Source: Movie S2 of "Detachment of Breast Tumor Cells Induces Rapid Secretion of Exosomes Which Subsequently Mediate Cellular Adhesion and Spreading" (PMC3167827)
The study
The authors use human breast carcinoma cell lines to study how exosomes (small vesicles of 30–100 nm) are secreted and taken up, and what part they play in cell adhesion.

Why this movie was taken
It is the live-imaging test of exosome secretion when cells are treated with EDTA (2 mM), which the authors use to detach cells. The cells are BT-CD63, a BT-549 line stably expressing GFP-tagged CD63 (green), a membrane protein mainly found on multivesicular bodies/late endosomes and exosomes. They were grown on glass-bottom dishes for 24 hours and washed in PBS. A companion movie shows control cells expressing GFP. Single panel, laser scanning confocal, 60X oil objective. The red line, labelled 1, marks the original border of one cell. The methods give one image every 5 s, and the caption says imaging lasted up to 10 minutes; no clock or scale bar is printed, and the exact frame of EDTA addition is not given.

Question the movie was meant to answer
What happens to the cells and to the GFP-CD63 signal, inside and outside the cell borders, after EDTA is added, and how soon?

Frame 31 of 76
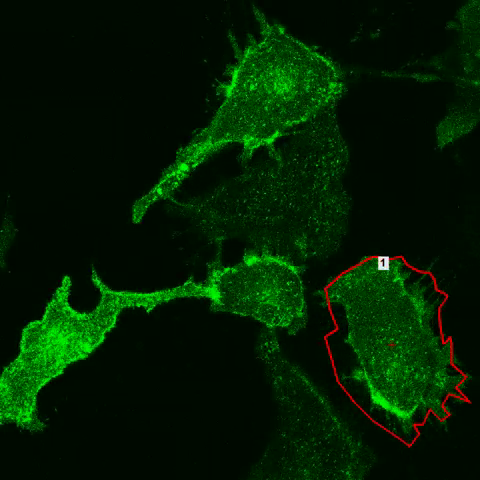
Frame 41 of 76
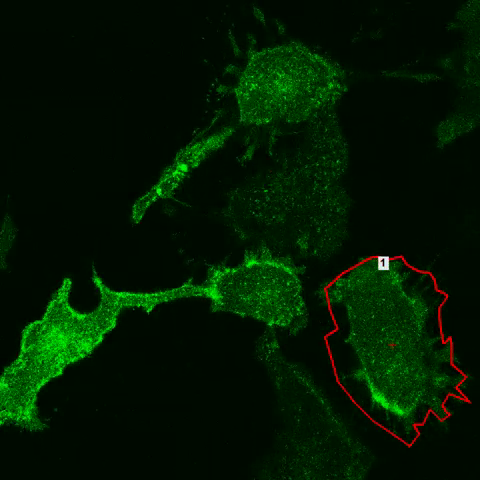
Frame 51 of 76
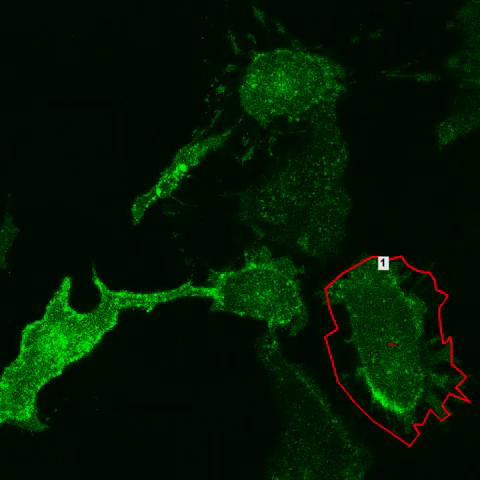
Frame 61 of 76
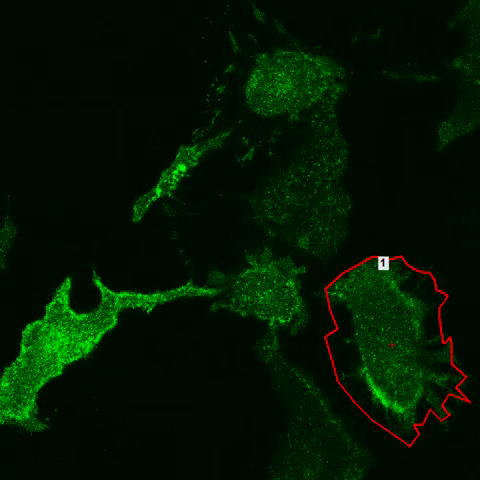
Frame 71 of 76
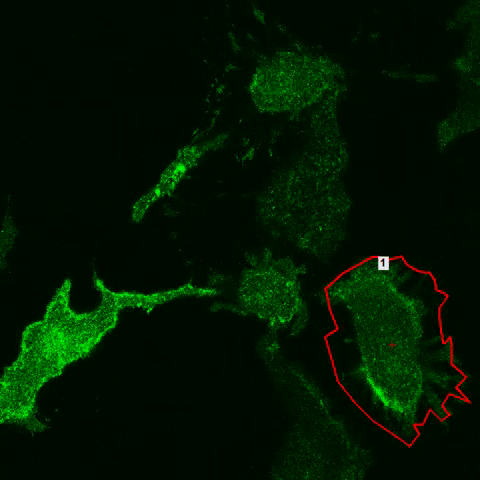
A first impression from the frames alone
Spikes left by the retracting upper cell become beaded, stationary CD63 rows resembling retraction fibres with migrasome-like swellings. Seen: spikes continuous with the body around frames 28-37 become separated strips and rows of dots by frames 41-51 and keep their positions to the end. Established: retraction fibres are rich in tetraspanins, and migrasomes are tetraspanin-rich vesicles that grow on such fibres. Inference: some outside CD63 could be fibre-borne swellings or fragments formed by pearling, a third category besides exosomes and plain membrane debris. Growth of individual dots is not demonstrated, and a fibre partly lifted out of the slice would also look dotted.

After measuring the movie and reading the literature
Retracting cell leaves anchored, partly dotted membrane strips
When EDTA makes one breast cancer cell pull in, pieces of its CD63-labelled edge and spike tips stay where they already were on the glass; one strand turned dotted over about three minutes, but nothing shows that the dots are migrasomes.

Three tests that would settle this are missing: depth, a membrane dye and electron microscopy. There is one CD63 movie and one clear cell.

As the upper cell rounds up in EDTA, CD63-labelled membrane stays on the glass. Between about frames 30 and 45 the body draws in and leaves strips and small dots. Of 40 late-picked spots, 85% shift by no more than one pixel from frame 48 to 76, and their median intensity is unchanged, although 11 brighten and 7 dim by over 20%. All sit on the earlier outline, spikes or deposits.

The claim that spikes become beaded is only partly right. On the left flank, 6 of 7 compact dots were separate spots before the body withdrew. At three measured spikes all shafts fade and two tips persist; the third tip also fades. One dot is faint at first and brightens later, so not every dot is old.

Of five strips left by this cell, one changes from even to dotted while its peaks hold: its unevenness rises from 0.10 to 0.39 and the final pattern is stable. Three stay fairly even. A fifth grows patchy, but while dimming throughout. Four strands of two other cells show no beading with kept peaks, though one grows patchy as it dims; a brighter bridge that stays attached also remains even. The dotted strand loses about 30% of its signal, against about 14% for the top strip, so not all of the missing membrane gathers into beads. Breakage, lifting from the slice and partial pearling remain open.

The best-supported account, about 75%, is plasma membrane anchored at adhesion sites. This is inferred, since no adhesion marker was imaged. Dots about 0.6 um wide show no clear widening, and migrasomes take hours, so that label is not supported. Older exosome deposits under spikes may contribute, as in CD63 trails of another cancer line.

The paper describes particles shooting out and fading. Figure 2B shows these strips without naming or measuring them. Figure 1 supports vesicle secretion after detachment by other assays, so nothing here overturns it. The BAPTA panel does not decide the matter, nor does the GFP movie.

CD63 rows on retraction fibres and beading within minutes are both in print. What is left is one possible beading event after EDTA, and a caution for reading this movie.

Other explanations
1. Pearling into retractosome-like or early migrasome-like beads: about 30% for strand A, about 10% elsewhere. For: continuous to beaded within about 3 min at 5 s per frame, peaks kept. Against: 1 of 5 strips, irregular spacing, signal lost, no clear width growth.
2. Mature migrasomes: <5%. A review gives hours and 0.5-3 um.
3. Parts of fibres lifting out of the slice: about 35% for strand A's gaps. For: C2 and the mid-cell strand become patchy while dimming. Against: stable peaks in A.
4. Plain breakage and recoil of strand A: about 35%; cannot be told from 1 or 3 here.
5. Freshly released exosome clusters (authors' reading): about 10% as the main content. Against: stationary, footprint-shaped, mostly predating withdrawal. Older exosome deposits under spikes may contribute (20-30%); such CD63 deposits are known and are not separable here.
6. Bleaching, compression or drift as sole cause: about 5%.

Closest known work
Nearest opened: PMC7190671, pHluorin-CD63 puncta left by migrating HT1080 cells, 85% immotile, in linear trails and/or on retraction fibres, 80-160 nm vesicles by CLEM. Same: stationary CD63 rows by retraction fibres. Different: migration; puncta negative for a plasma-membrane marker, a test absent here.
PMC11473597 (opened; review): retractosomes, 50-250 nm, beads on a string, formed within minutes along broken fibres (Wang et al. 2022, original not opened). Same: beading in minutes. Different: migration, EM.
PMC9950420 (opened): tension-driven swellings before TSPAN4 recruitment. Same: proposed mechanism. Different: TSPAN4 fibres and model tubes.
PMC11081009 (opened): calls fibre-migrasome complexes released cell fragments and warns that filopodial tip vesicles resemble migrasomes, as for our left dots.
PMC8289845 (opened passages): CD63 passes through the plasma membrane; nothing found on remnants.
PMC276063 could not be opened.
Left as new: only that one CD63-rich strand beaded within minutes of EDTA rounding, plus a caution on reading this assay.

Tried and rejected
General migrasome growth: rejected. Beading of all spikes: rejected, 1 of 5 upper-cell strips and 0 of 4 strands in two other cells. Left dots as pearled fibres: rejected for 6 of 7, open for 1. Drift or frame repeats: rejected. Discarded measurements: two misplaced bridge lines (E), replaced by a ridge measurement; the off-axis tail line; diverged Gaussian fits to long strips. S1 as negative control: uninformative. Searches on EDTA detachment and fibre vesicles gave no direct match in titles and abstracts.

